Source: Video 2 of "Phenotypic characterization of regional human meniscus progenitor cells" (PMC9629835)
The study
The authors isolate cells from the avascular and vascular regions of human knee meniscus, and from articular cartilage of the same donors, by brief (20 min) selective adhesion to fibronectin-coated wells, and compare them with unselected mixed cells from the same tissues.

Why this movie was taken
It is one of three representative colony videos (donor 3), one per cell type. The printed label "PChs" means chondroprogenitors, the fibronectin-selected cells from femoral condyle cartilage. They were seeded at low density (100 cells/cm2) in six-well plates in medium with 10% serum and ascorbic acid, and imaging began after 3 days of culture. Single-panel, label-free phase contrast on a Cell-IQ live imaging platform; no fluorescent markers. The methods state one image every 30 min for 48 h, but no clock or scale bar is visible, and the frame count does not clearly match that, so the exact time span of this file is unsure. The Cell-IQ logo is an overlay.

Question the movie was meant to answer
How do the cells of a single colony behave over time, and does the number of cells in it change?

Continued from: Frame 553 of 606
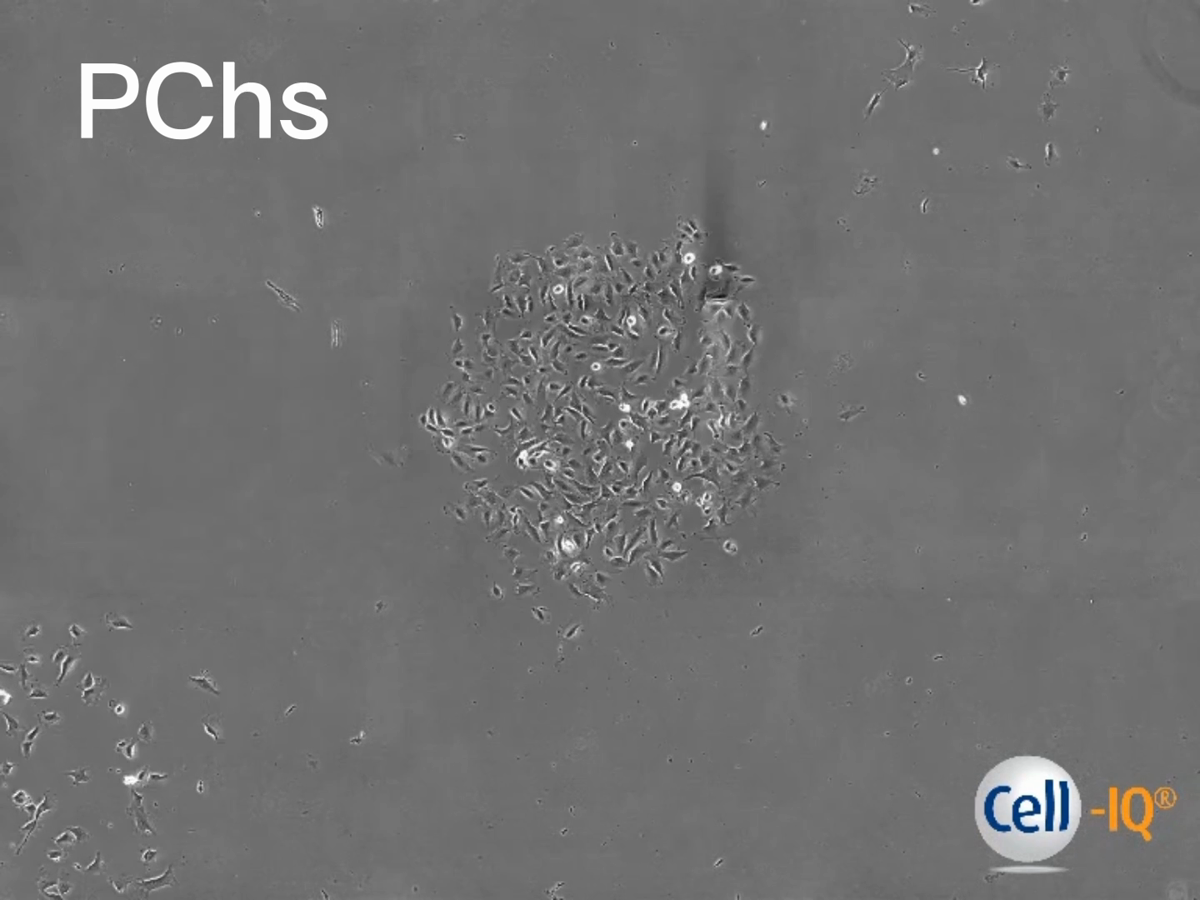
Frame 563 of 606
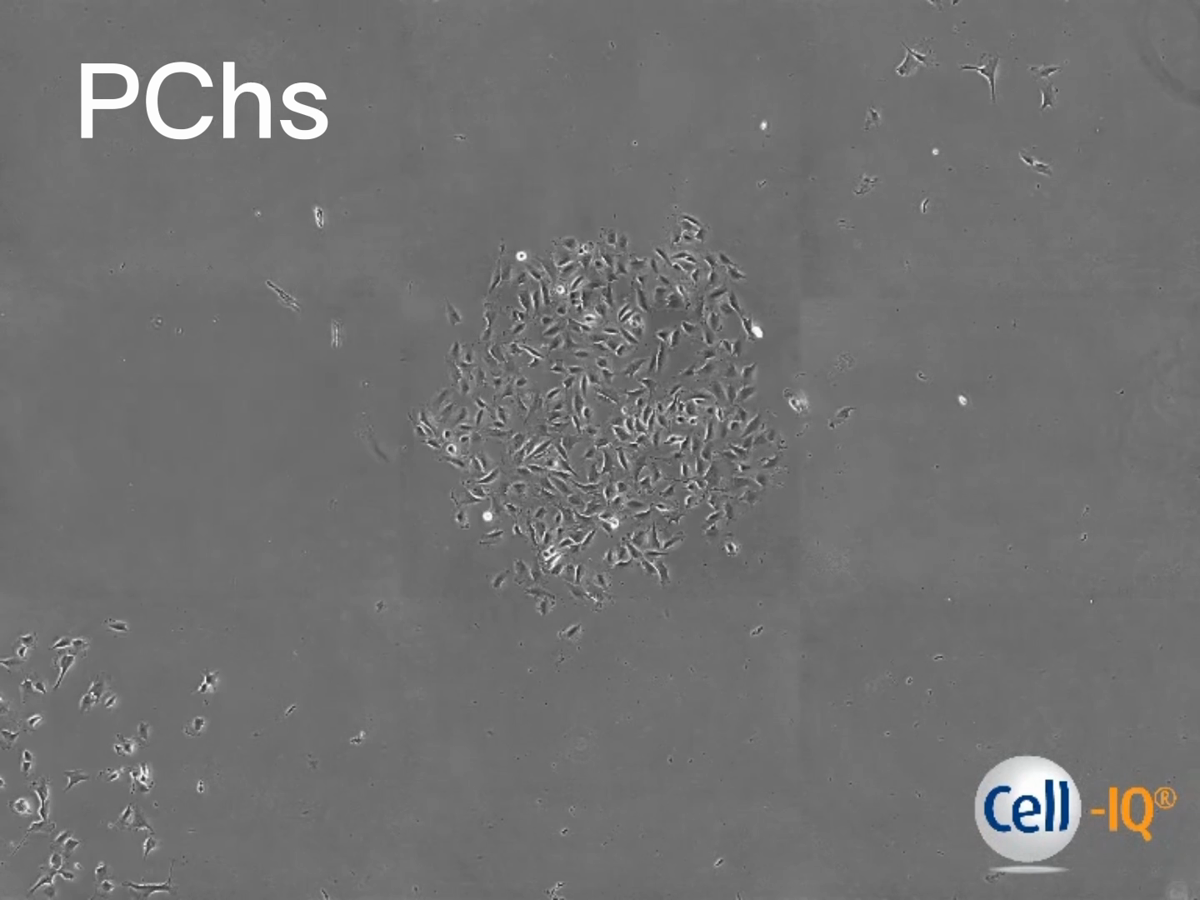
The colony's mitotic wave is fading: sites with round or paired cells fall from about ten to twelve to roughly six to eight, because cells finish division and respread faster than others enter it. No corpses remain, so I estimate 235 to 310 cells. In the lower-right interior, a round cell became a bright pair, then small spread cells; the right-interior cluster likewise flattened into a patch of small neighbours. The small central daughter that had stayed bright flattened among spread cells within a few frames, so it was late to respread and not dying.

Entry into mitosis continues mainly at the rim. An upper-rim cell rounded and became a pair, while newly rounded cells at the upper-left and lower-left rims have not yet split. One right-rim cell stays bright and elongated, its outcome open.

The straggler beyond the right rim has become bright, possibly dividing. In the lower-left group, two spread cells now replace the bright irregular one, supporting division there.

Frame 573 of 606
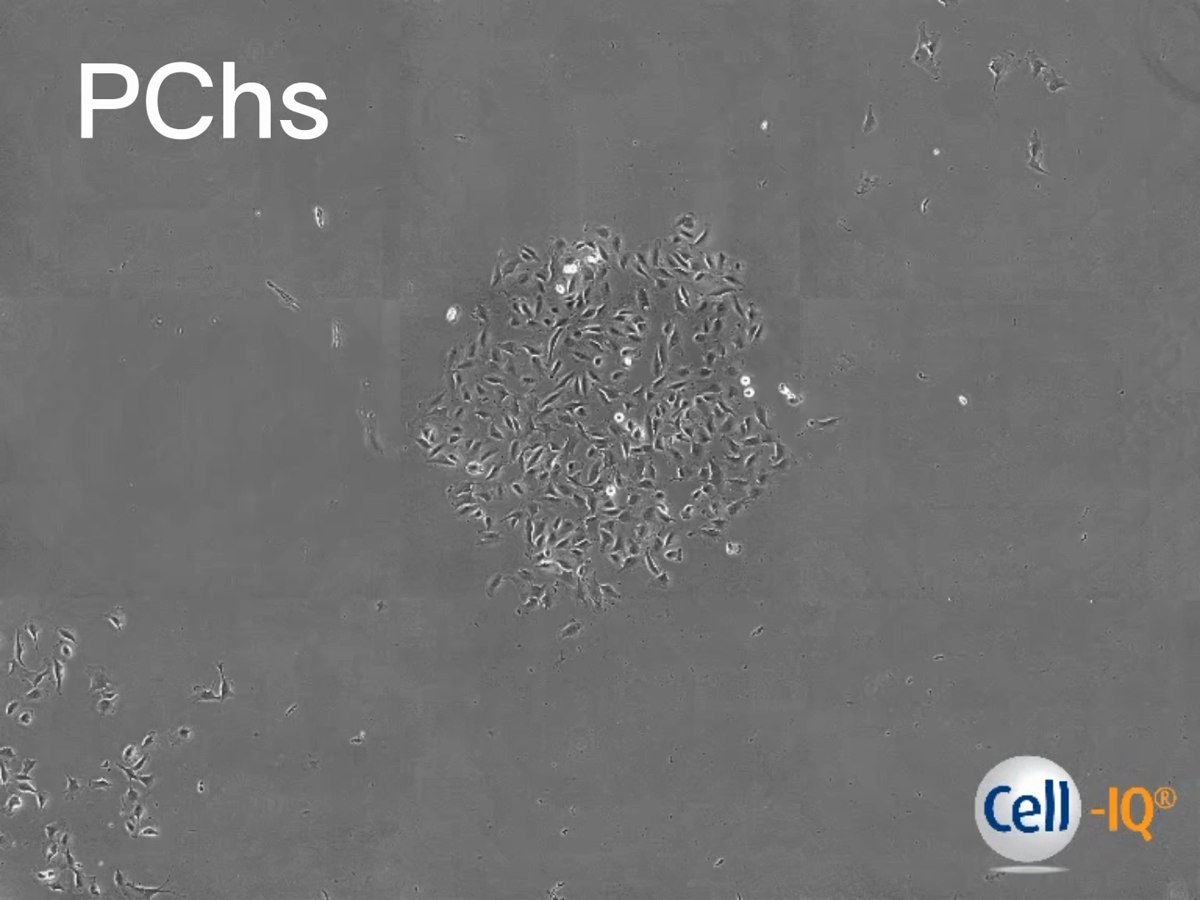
The colony is dividing briskly again, so my note that the mitotic wave was fading was premature. The earlier round cells split and respread, but others entered mitosis, taking round or paired sites to about nine to eleven. The new ones include a cluster under the upper rim, two neighbours at the right rim and several interior cells. With no corpses accumulating, I estimate 240 to 320 cells.

The newly rounded upper-left and lower-left rim cells I had left open both became pairs within two or three frames and soon flattened. The elongated right-rim cell also broadened and respread, probably as daughters. A spread cell at the upper-left rim rounded and is now elongating, while the straggler beyond the right rim rounded and now looks like a flattening pair.

One upper interior cell stays round throughout while neighbours divide, suggesting slow mitosis, arrest or early death.

The lower-left group keeps crawling around a wider opening, so its cells are still not building a stable sheet.

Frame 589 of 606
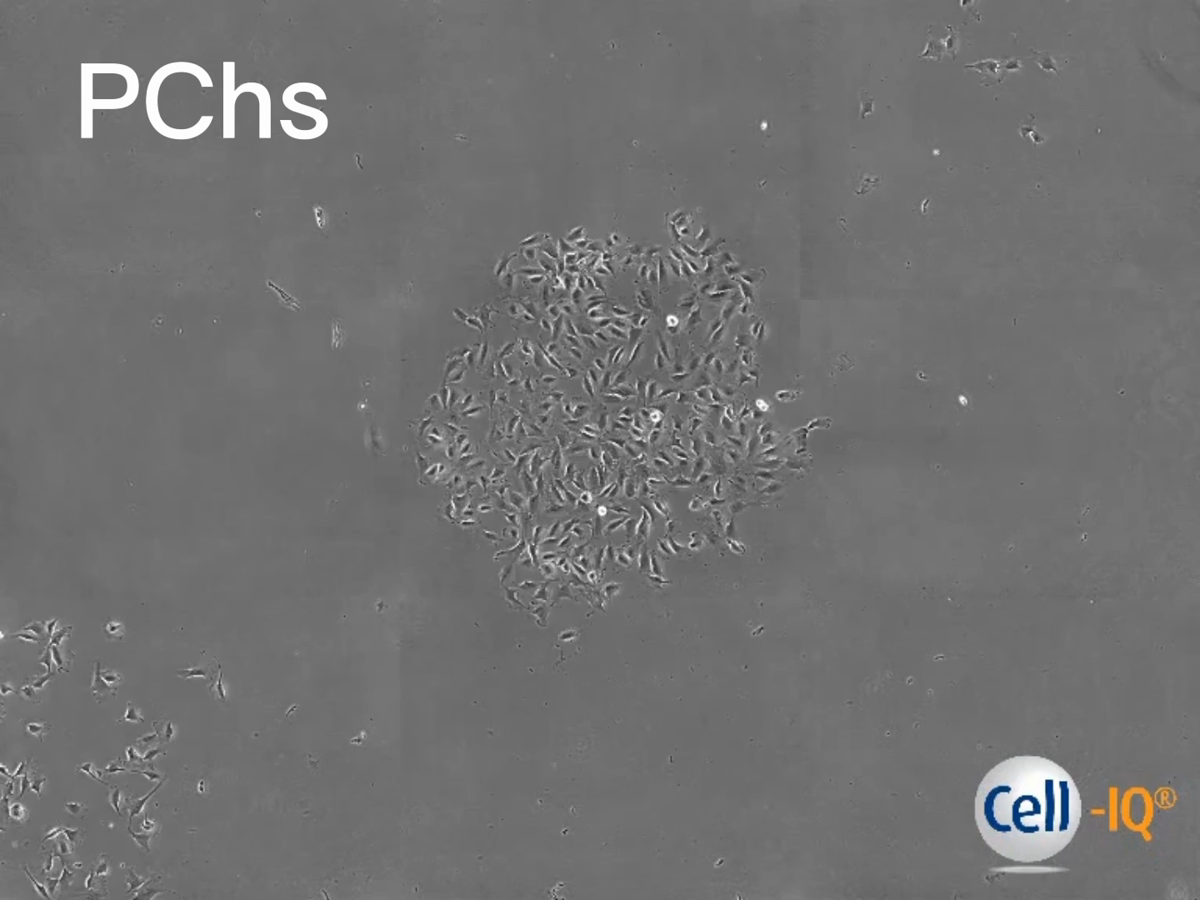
The colony's mitotic wave is now really subsiding: round or paired sites fall from about nine to eleven to roughly five, near the usual 2%, as earlier divisions finish faster than new cells round. No corpses accumulate, so I estimate 245 to 330 cells.

The cluster under the upper rim respread within a few frames. The bright upper-left rim cell gave way to two elongated cells, supporting division, and two round cells in the left interior split and flattened close together in time. The two round neighbours at the right rim also flattened; another cell there then rounded and split into a pair within about two frames. The upper interior cell I thought might be arrested stayed round for about 40 frames in all, against four to eight for most cells. It has now lost its round form among spread neighbours, without my seeing a pair or fragments. It therefore probably re-attached alive, but a hidden division or mitosis that ended without splitting remains possible.

Daughters beyond the right rim spread and met a neighbouring straggler, while rim cells crawled toward them, nearly rejoining them to the patch. The lower-left group still shifts around its opening, with one cell newly round.

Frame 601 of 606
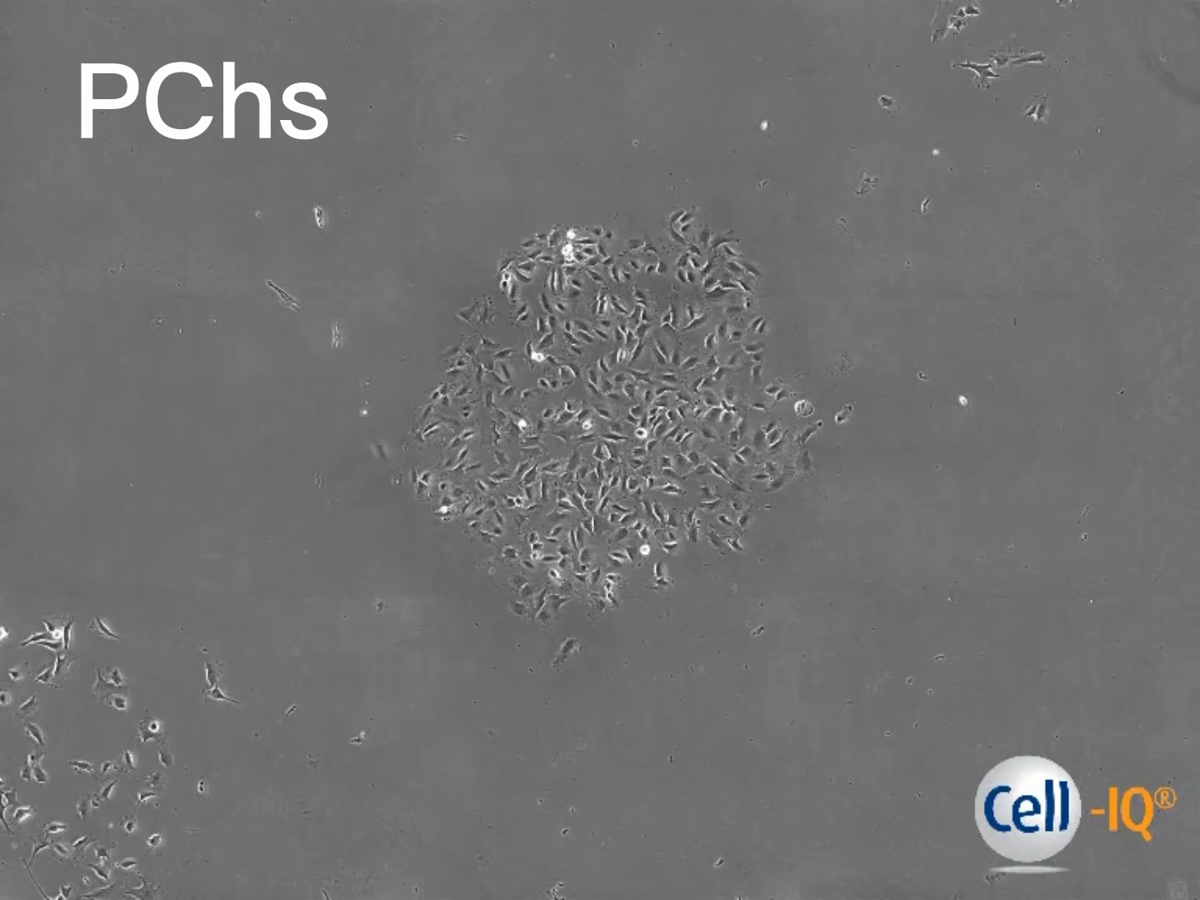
The colony has entered a fresh burst of mitosis, so my note that the wave was really subsiding was premature. Round or paired sites rise from about five to eleven or twelve halfway through, mostly in the left and lower parts and at the upper rim, then fall to about eight. At least four cells in the left and lower parts become bright pairs almost together and then flatten. They lie apart from one another, so this looks more like loosely shared timing than neighbours triggering each other, and chance is possible. A left-rim cell goes from round to flattened daughters within about four to six frames, or 20 to 30 minutes if the file spans 48 h, as estimated before. No corpses accumulate, so I estimate 255 to 345 cells.

The right-rim pair respread early. A separate cell beyond it has drawn in to a compact rounded form without the bright halo of the mitotic cells, so it may only be detaching partly. A nearby straggler is again separate, so contact was brief. In the lower-left group, a spread cell lies where the round one was, its daughters untraced, while cells still shift around the opening.

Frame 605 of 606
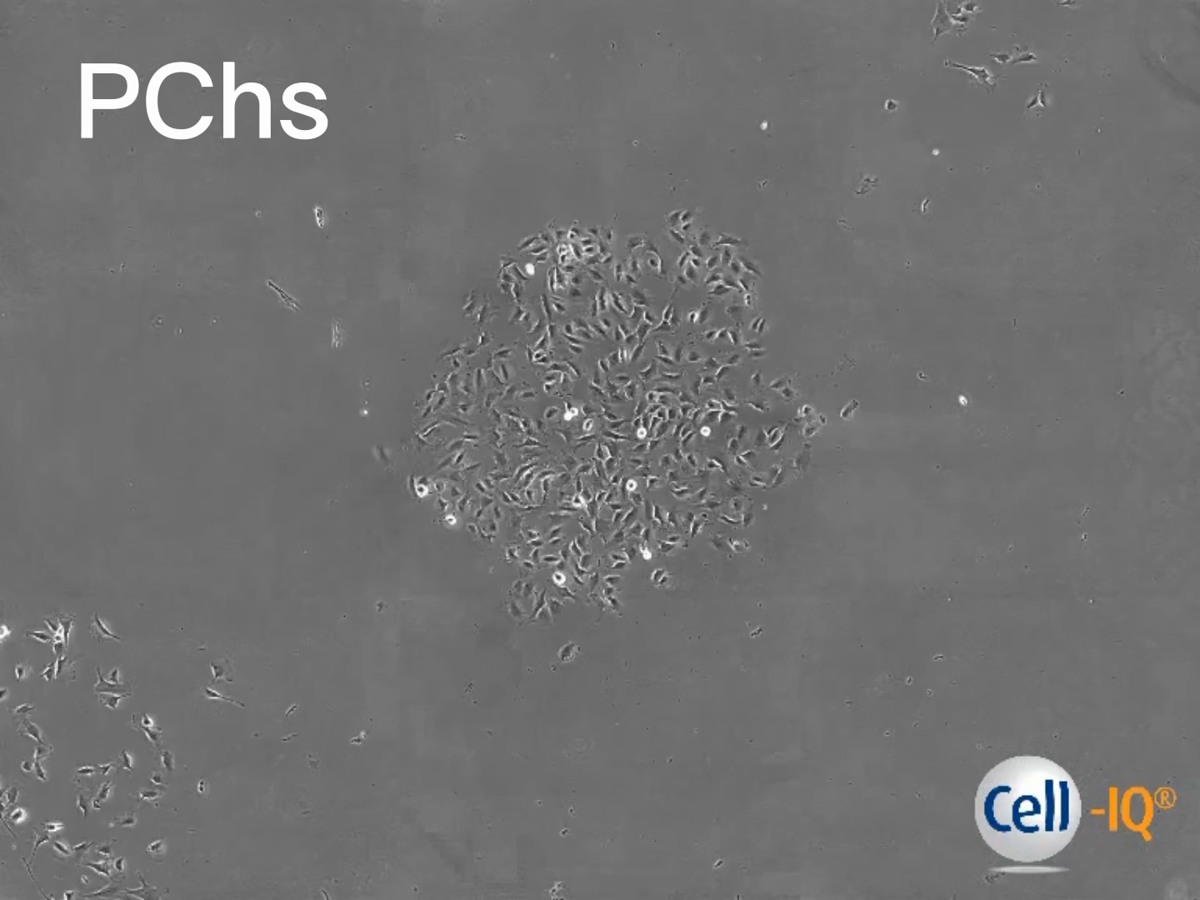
The colony is still dividing as the movie nears its end. The dip to about eight round or paired sites was brief, because new cells rounded in the interior, at the upper-left and left rims and in the lower lobe, bringing the total to about eleven. A round lower-right cell became a bright pair within two frames, and an interior cell on the left also became a pair. The upper-rim cluster flattened. Beyond the right rim, the compact cell loosened as the straggler below met it, so the two small cells there are probably these two and not daughters. One central cell stays round throughout, outcome open.

In the lower-left group, one cell rounded while joined cells beside the group crawled apart, again suggesting weak adhesion.

With roughly 260 to 350 cells, the colony has grown about seven- to ninefold, or nearly three doublings. If the file spans 48 h, that is about one per 16 hours, with no clear sign yet that crowding stops division.

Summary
The chondroprogenitors grow as a loose, motile, proliferating colony. Spread cells crawl, round up, divide into pairs and respread, usually within about four to eight frames. Their contacts are probably weak and often remade, yet most relatives remain in the patch.

The main colony held roughly 35 to 40 cells at frame 1. It spread early, reached about 130 to 160 cells by frame 337, and ended near 260 to 350 at frame 605, with stragglers also dividing. Mitosis rose and fell: it was sparse from about frame 457 to 516, frequent from 517 to 556, then dipped and recovered. No corpses accumulated, so losses appear small, although brief deaths could be missed. One upper interior cell stayed round for about 40 frames without a visible pair. The lower-left group dispersed into motile cells around a changing opening.

If the file spans 48 h, each frame is about 5 min and doubling takes about 16 h. But at least 303 different images are present, so 30 min between images would mean six days or more and a doubling time of about 50 h or longer. Elsewhere, fibronectin-selected chondroprogenitors reached about five doublings by day 12 [PMC8654938], which fits slower growth better. Absolute rates are therefore unsure.

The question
The movie clearly answers the direction of change: colony cell number rises about seven- to ninefold, nearly three doublings. Frames 1, 337 and 605 show the increase, while divisions are followed to daughters near frames 5, 281, 307 and 511. The cells crawl individually, round briefly, divide and respread; the colony expands and becomes rounder, with few cells leaving. Division continues at frame 605.

It answers only partly how fast and from whom: counts are estimates, the clock is uncertain, and neither a single founder nor most lineages can be verified. Rough counts in the companion videos suggest about sevenfold growth for the avascular meniscus progenitor colony and more for the vascular one, but image-assembly faults and single colonies prevent a comparison of cell types.

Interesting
First, mitoses come in waves, but neighbours do not clearly round together more often than randomly placed divisions would; only the last 100 frames hint at it. The lull before frame 517 and the burst after it, about half and one and a half times the expected number, suggest loosely shared timing across the colony. Sisters and cousins have similar cycle lengths in other human cells [PMC7018508], but kinship is not visible here. Confidence is low to moderate; lineage tracking with a FUCCI cell-cycle reporter would test it.

Second, the main colony's outline grew about eightfold between frames 1 and 605, similar to its cell number. Average density therefore changed little: migration may balance division, so continued proliferation does not test strong crowding. I am moderately sure; segmentation and blocking division or Rac-driven migration would test this.

Third, sisters do not always respread together. In at least four divisions, as near frames 371 to 393 and 545 to 557, one daughter probably stayed round and bright after its sister flattened. It may lie on top of its sister and lack free surface, or inherit fewer adhesions; imaging focal adhesions through division would tell.

Fourth, the lower-left group dispersed more than the main colony. Different adhesion or motility is possible, but its initial density and cells beyond the field edge could also explain it. Confidence is low; tracking many clonal colonies, then staining N-cadherin and integrins, would help.

